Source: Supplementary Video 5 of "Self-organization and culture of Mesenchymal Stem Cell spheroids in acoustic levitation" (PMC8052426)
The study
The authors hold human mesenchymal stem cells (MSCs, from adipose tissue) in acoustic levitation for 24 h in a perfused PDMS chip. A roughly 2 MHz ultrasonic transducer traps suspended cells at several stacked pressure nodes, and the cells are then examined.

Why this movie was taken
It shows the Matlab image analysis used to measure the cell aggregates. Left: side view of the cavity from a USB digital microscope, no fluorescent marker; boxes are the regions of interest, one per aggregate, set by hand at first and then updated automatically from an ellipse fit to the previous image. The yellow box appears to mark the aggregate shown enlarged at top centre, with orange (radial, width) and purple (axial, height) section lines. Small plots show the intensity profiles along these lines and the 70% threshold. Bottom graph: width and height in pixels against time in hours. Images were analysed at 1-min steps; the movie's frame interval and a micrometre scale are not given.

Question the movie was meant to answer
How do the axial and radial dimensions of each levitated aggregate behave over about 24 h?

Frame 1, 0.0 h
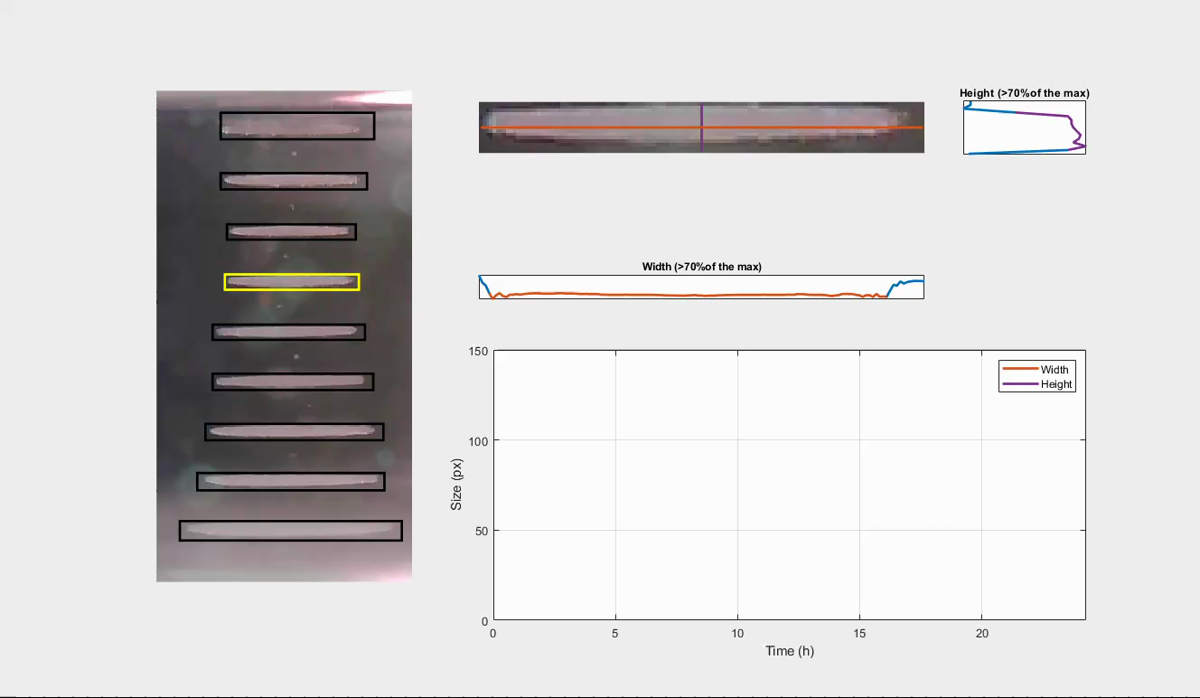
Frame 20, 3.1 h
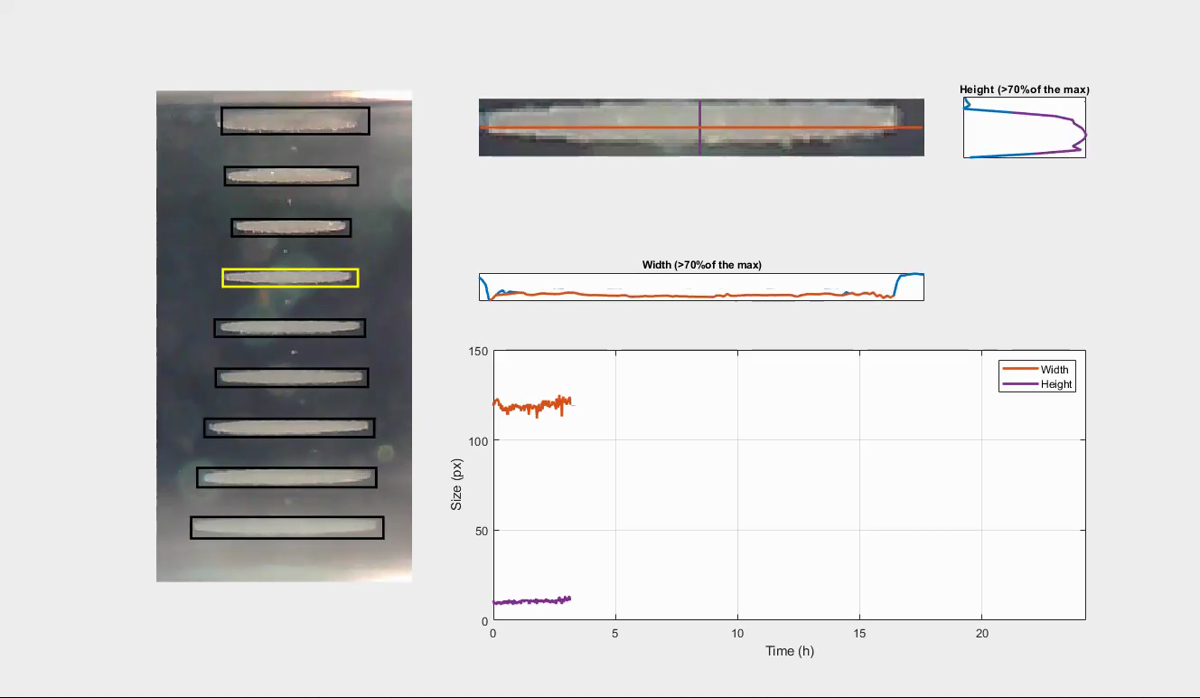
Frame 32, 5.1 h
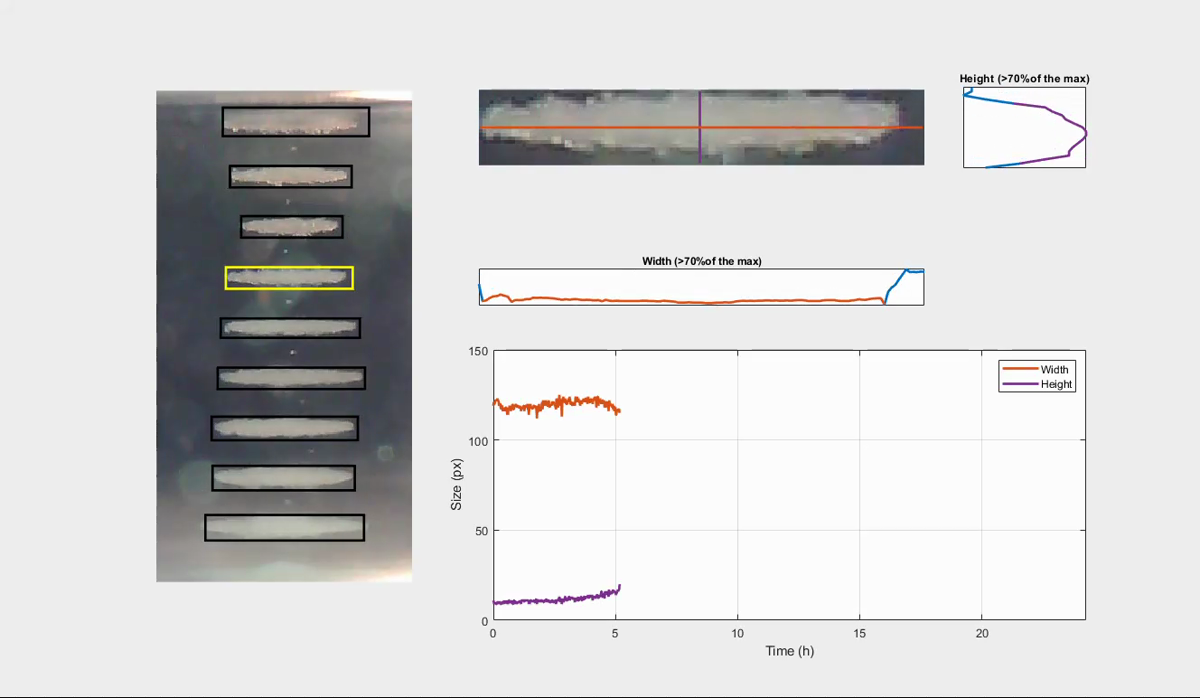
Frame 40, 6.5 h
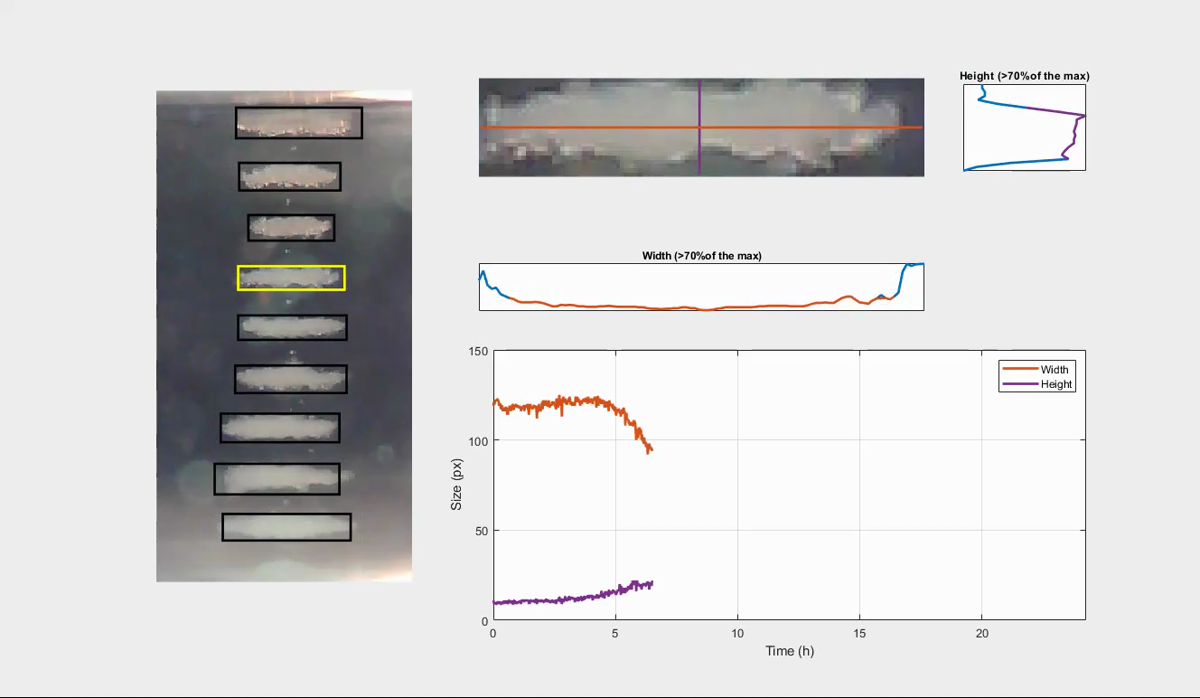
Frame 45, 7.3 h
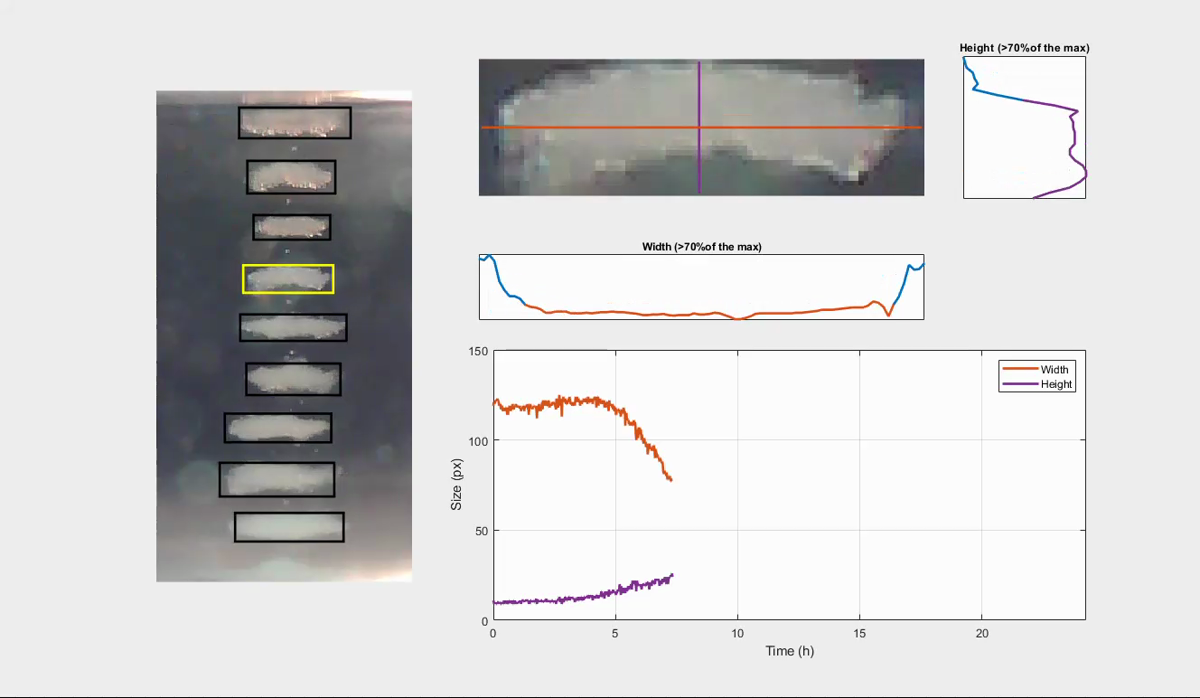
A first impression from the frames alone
Layers of very different size shorten by a similar fraction in a similar time, as in scale-free active contraction. Seen: starting widths differ by about 1.7-fold, yet all layers end at roughly 36-48% of their starting width. Between about 5 and 8 h the lowest, the measured and the third-from-top layers each lose roughly 35-45% of their width, so edge speed grows with layer size. Known: contractile actomyosin networks and cell-laden gels can shorten uniformly, with edge speed proportional to size, because every part shortens at the same relative rate. Inference: if tension were generated only at the rim, or the layers were gathered by a fixed-speed drift, large layers should take longer. Similar strain points to contractile units distributed through the whole layer and connected across about a millimetre without a substrate. A common change in the field is a rival explanation.

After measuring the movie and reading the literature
Levitated cell sheets shrink roughly in proportion
In two runs, floating sheets of human stem cells held by sound shrank at roughly similar percentages per hour despite different widths, so wider sheets tended to have faster edges; which force does this was not tested.

Cells trapped by sound form thin discs that draw in over hours and become thick spheroids. The first reader proposed that discs of different size shorten by a similar fraction in a similar time, as if contractile units filled the sheet. The force was not tested: there is no inhibitor, no fixed-cell control and no tracked cell in these movies.

I re-measured the same run in Video 3, and an independent run in Video 2: 14 layers, 2 runs. In Video 3 all 8 layers ended at 34-48% of starting width. From 4 to 8 h they shortened by 0.105-0.162 per hour, with edge speed going as width to the power 1.07+-0.80. In the reader's 5-8 h window the estimate, 1.24+-1.33, decides nothing. Video 2 is cleaner: 6 of 6 layers at 0.43-0.52 per hour, exponent 0.95+-0.52, stable to threshold. Pooled it is 1.04+-0.47. A caption hides the early left ends of two Video 3 layers; without them my hand estimate is about 0.8+-0.7, so constant edge speed is only narrowly excluded, and the result rests mainly on Video 2. Beads stayed flat for 93 h.

Several results go against a simple law. Onset differs between layers, duration varies threefold, and the final fraction depends on size in a way that rounding of equal-thickness sheets would also give (inference).

Radii enclosing 25 to 95% of the outline's volume had shrunk alike in 6 of 6 Video 2 layers at 2.5 h and 8 of 8 Video 3 layers at 8 h; a simulated rim-only contraction separates them. Between 5 and 7 h, however, some Video 3 layers thickened at the centre first. The measure assumes axial symmetry and uniform density, and apparent volume was not conserved.

So roughly size-independent, sheet-wide shrinkage is a fair description. Distributed actomyosin tension is one cause. Surface tension on a film without drag predicts the same, and a radial trap force could too, although still beads and a delayed start argue against it as sole cause. A rim purse string is disfavoured.

The paper reports simultaneous contraction of all layers and no contraction of beads, and plots only means. The physics is known from microtubule networks, whose timescale is size-free without drag, and from telescopic actomyosin. What remains new is a modest measurement in living, substrate-free sheets. Myosin inhibition, fixed cells in the same field and tracked cells seen from above would decide.

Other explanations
(1) Tissue surface tension/adhesion rounding a viscous film: tension on both faces gives a strain rate set by thickness, not radius, so the same scaling (inference). For: end-size exponent near 2/3 at 18 h. Not separable here; about 35%. The reader's step from similar strain to distributed contractile units is therefore too strong. (2) Rim line tension or fixed-speed edge drift: predicts edge speed independent of width. Against: Video 2 exponent 0.95+-0.52 and no rim accumulation; Video 3 alone does not exclude it. About 5-10%. (3) Acoustic gathering: a radial force proportional to distance also gives size-free motion; the supplement says transverse and secondary forces gather cells. Against: beads stay flat 93 h, and cells wait 4-5 h in one run and about 1 h in the other. Beads are not cells, so a drift in field or cell stiffness is not excluded; about 10-15% as main cause. (4) Segmentation artefact: the trend survives three thresholds, but the caption does bias layers 1-2 of Video 3 and inflates certainty. (5) Lighting change: early only.

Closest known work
Nearest opened: PMC4764591 (Foster 2015): microtubule networks in extract contract to a similar final fraction; timescale = a constant viscous term plus a drag term growing with width squared, so without drag it is size-independent. Differs: extract in walled channels, dense edges, not cells. PMC5007339 (Linsmeier 2016, opened): 'telescopic' actomyosin; boundary velocity grows with size, strain rate nearly constant. Differs: um scale, light-activated, reconstituted. PMC8052426 (source, opened): same data, no size scaling. PMC6308197 (rod microtissues, passages opened): scaffold-free contraction over 24 h, delayed by PI3K inhibition. Seen as abstracts only: PMC5067607, PMC8046983 (detached MSC sheet diameter falls 2.4-fold), PMC10197840. Left as new: a size-scaling measurement in substrate-free, millimetre-wide living MSC sheets (14 layers, 2 runs).

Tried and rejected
ROI boxes as widths: rejected, they lag and overlap late. Full collapse of normalised curves: fails in Video 3 (unequal onset, threefold spread of durations). Constant edge speed: rejected in Video 2 and pooled, not in Video 3 alone. Exact affinity at all times: fails in several Video 3 layers at 5-7 h. Similar end fraction as proof of scale-free contraction: rejected, since rounding fits. My first claim that only the lowest layer starts early: withdrawn, because the caption hides the narrowest layer's edge. Videos 4 and 6: no contraction time course.

